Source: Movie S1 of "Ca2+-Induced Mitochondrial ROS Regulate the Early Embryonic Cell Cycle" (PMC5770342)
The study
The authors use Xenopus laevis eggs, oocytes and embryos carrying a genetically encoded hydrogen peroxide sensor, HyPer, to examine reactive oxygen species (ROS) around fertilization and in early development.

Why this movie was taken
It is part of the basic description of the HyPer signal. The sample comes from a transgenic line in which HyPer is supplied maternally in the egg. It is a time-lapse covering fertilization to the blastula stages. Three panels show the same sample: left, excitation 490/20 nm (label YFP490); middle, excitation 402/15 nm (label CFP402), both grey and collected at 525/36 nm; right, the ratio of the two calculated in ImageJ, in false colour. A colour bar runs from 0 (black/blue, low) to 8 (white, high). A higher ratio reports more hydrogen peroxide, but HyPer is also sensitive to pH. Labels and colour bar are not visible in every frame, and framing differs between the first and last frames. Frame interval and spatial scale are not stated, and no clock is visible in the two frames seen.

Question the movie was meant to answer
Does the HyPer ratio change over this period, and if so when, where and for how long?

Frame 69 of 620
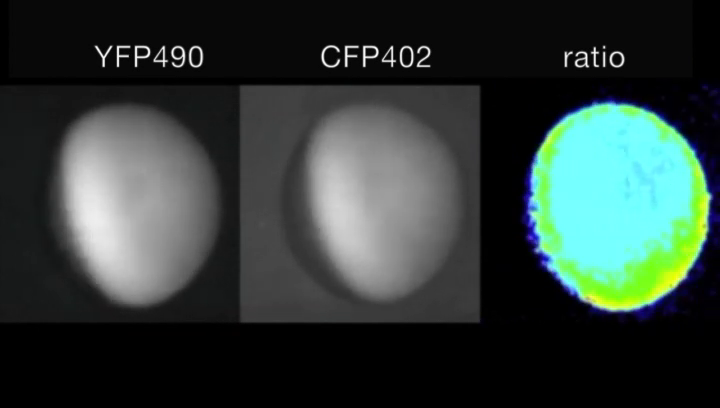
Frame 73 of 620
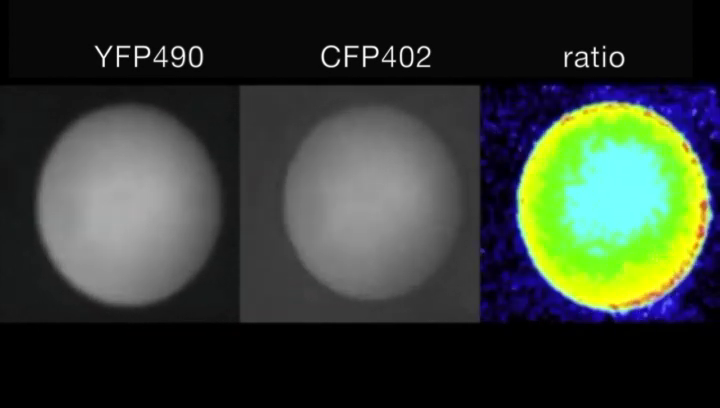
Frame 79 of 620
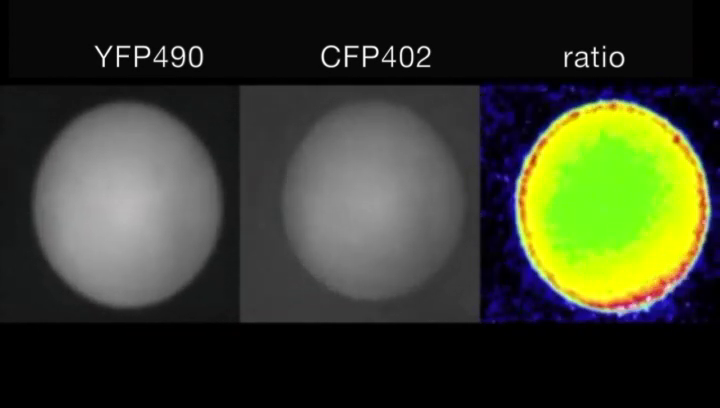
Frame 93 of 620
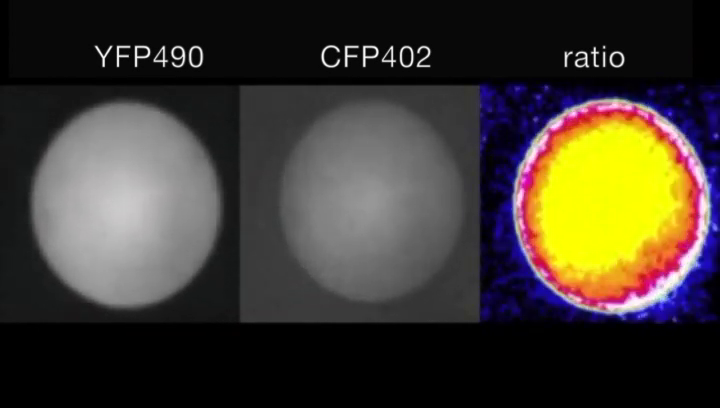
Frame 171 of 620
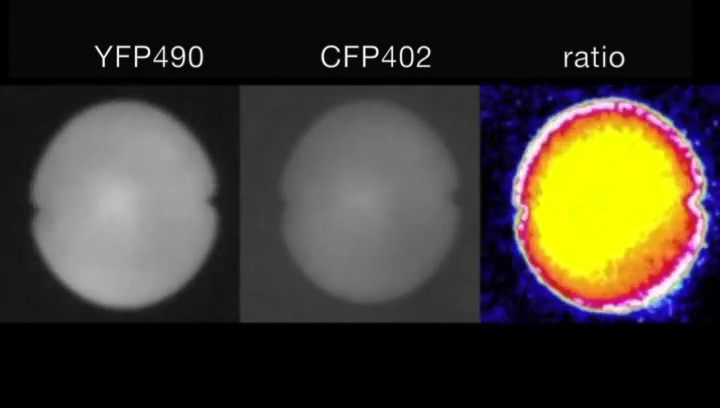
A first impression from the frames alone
The post-fertilization HyPer rise has a fast phase and then a slow creep, and never resets. Seen: after the righting turn the whole still face climbs several ratio steps between about frames 73 and 89-93, while the 402 nm signal dims and 490 nm holds or brightens slightly. The raised zone then creeps inward more slowly until about 124-142, and the face never returns to its starting level. Known: calcium taken up by mitochondria can stimulate respiration, and Xenopus cytoplasm also alkalinises after activation, so either can raise HyPer. Inference: two speeds could mean two contributors, such as a quick peroxide rise followed by slower alkalinisation or the reverse, or one process approaching saturation. The persistence implies a new steady state rather than an activation pulse.

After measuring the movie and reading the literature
Peroxide sensor rises after fertilization, then levels off
In this one frog egg the hydrogen peroxide sensor rises once after fertilization and stays high, and the 'slow creep' that seemed to follow is best read as the end of that rise plus the first of the cell-cycle ups and downs that the authors already plotted.

Some tests could not be run. There are no raw images, no calibration of the sensor, and no pH-control movie of a fertilized egg in its first cycle. What causes each part of the curve is therefore untested here; I can only ask whether the curve needs two parts.

When this Xenopus egg is fertilized, its HyPer signal climbs and stays up. The central 490/402 quotient goes from 1.48 at frame 73 to 1.98 at frame 105, with 490 nm brightening and 402 nm dimming, so bleaching or focus alone would not give it. The egg is still turning until about frame 73, so the onset cannot be timed well. The whole-disc signal ends at 0.80 of the rise and never resets. Rise and persistence are confirmed, in one egg.

The separate slow creep is not. Between frames 105 and 131 the face is nearly flat. For frames 73-131 a single sigmoid is preferred under 4 of 4 background choices, and adding a creep does not help. Fits that run to frame 137 or beyond do prefer a slope, but they include a bump that peaks near 139-151 and falls to 0.90 of the rise by 163-169, before the first furrow. I infer that this bump is the first cell-cycle swing; similar maxima recur afterwards.

The inward motion of colour is largely a look-up-table effect: the rim is higher beforehand and all six rings reach half-rise together. The outermost two rings finish slightly earlier, so a small rim lead remains possible. Later centre-rim trends change direction with background subtraction, and I draw nothing from them.

Movie S10, the one other movie that covers fertilization, rises to about frame 61, then falls and fluctuates. On its first 40 frames alone two exponentials are slightly favoured, and not on longer windows. The authors plot a fertilization time course in Fig. 7F, with a steep rise, shoulder, plateau and oscillation, and describe the level as sustained yet oscillating.

The strongest evidence against me is in the paper's oocytes. Pricked or ionophore-treated oocytes still gain a little after 20-40 minutes (Figs 1G, 2B, 2F, 4D), though Fig. 2D is flat. SypHer changes only 3.5% and then stays level, which speaks against alkalinisation as the bulk of the signal. Mitochondrial inhibitors lower the rise.

Verdict: one rise to a high, fluctuating level, already in the source paper. A slow component of a few percent is possible but not shown.

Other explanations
1. Fast peroxide plus slow alkalinisation (about 10%). For: HyPer is pH sensitive; activation raises pH; small late increments in oocytes. Against: SypHer +3.5% at 20 min then flat, versus HyPer +43.5% (n=27 and 28); SypHer in Fig. S3A-E controls near 1.0 at 30 and 60 min. Untested in fertilized eggs before first cleavage; sampling 20-30 min.
2. Slow peroxide or sensor-redox component (about 10%). For: the same oocyte increments without SypHer change. Against: no need for it in 1 egg and 1 embryo.
3. Sensor saturation shapes the plateau (about 25% as contributor, not exclusive). For: flat top. Against: signal moves above and below plateau and overshoots then falls after inhibitor wash-out. No calibration found.
4. Rotation, focus or display artefact for the whole rise (about 5%). Against: channels move oppositely after the egg is still; repeats in S10; paper n=11. It does confound frames 69-73.
5. Colour-boundary effect for the visual inward creep (about 80%): equal half-times and a pre-existing gradient.

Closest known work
Nearest: PMC5770342 (source paper, opened), Fig. 7F and 1G: same rise, rounding, sustained level and oscillation, with SypHer and inhibitor tests. What is left as new: only a kinetic fit saying no second component is needed, in 1 egg plus 1 embryo. PMC4227238 (review, opened in passages): calcium-dependent pH increase at Xenopus activation, mechanism obscure; no peroxide kinetics there. PMC3921120 (opened in passages): cycle lengths, used for timing. Not opened, search abstracts only: PMC6634078, PMC3024970, PMC5952670. Five searches brought up no other paper on HyPer kinetics after Xenopus fertilization.

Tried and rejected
Colour-decoded ratio of this movie sticks near 4.76-4.80 from frame 95 and cannot resolve a creep. Unbounded two-exponential fits were degenerate. Logistic plus creep wins only from frame 137 on; rejected as a separate phase because the ratio then falls to 0.90 of the rise by 163-169. Ring-by-ring long-term trends rejected as evidence because their direction flips with background choice. Sensitivity check: the same quotient detects later swings of roughly 10-20% of the rise (0.90 to 1.09), so a creep of that size would have been seen; a smaller one might not.

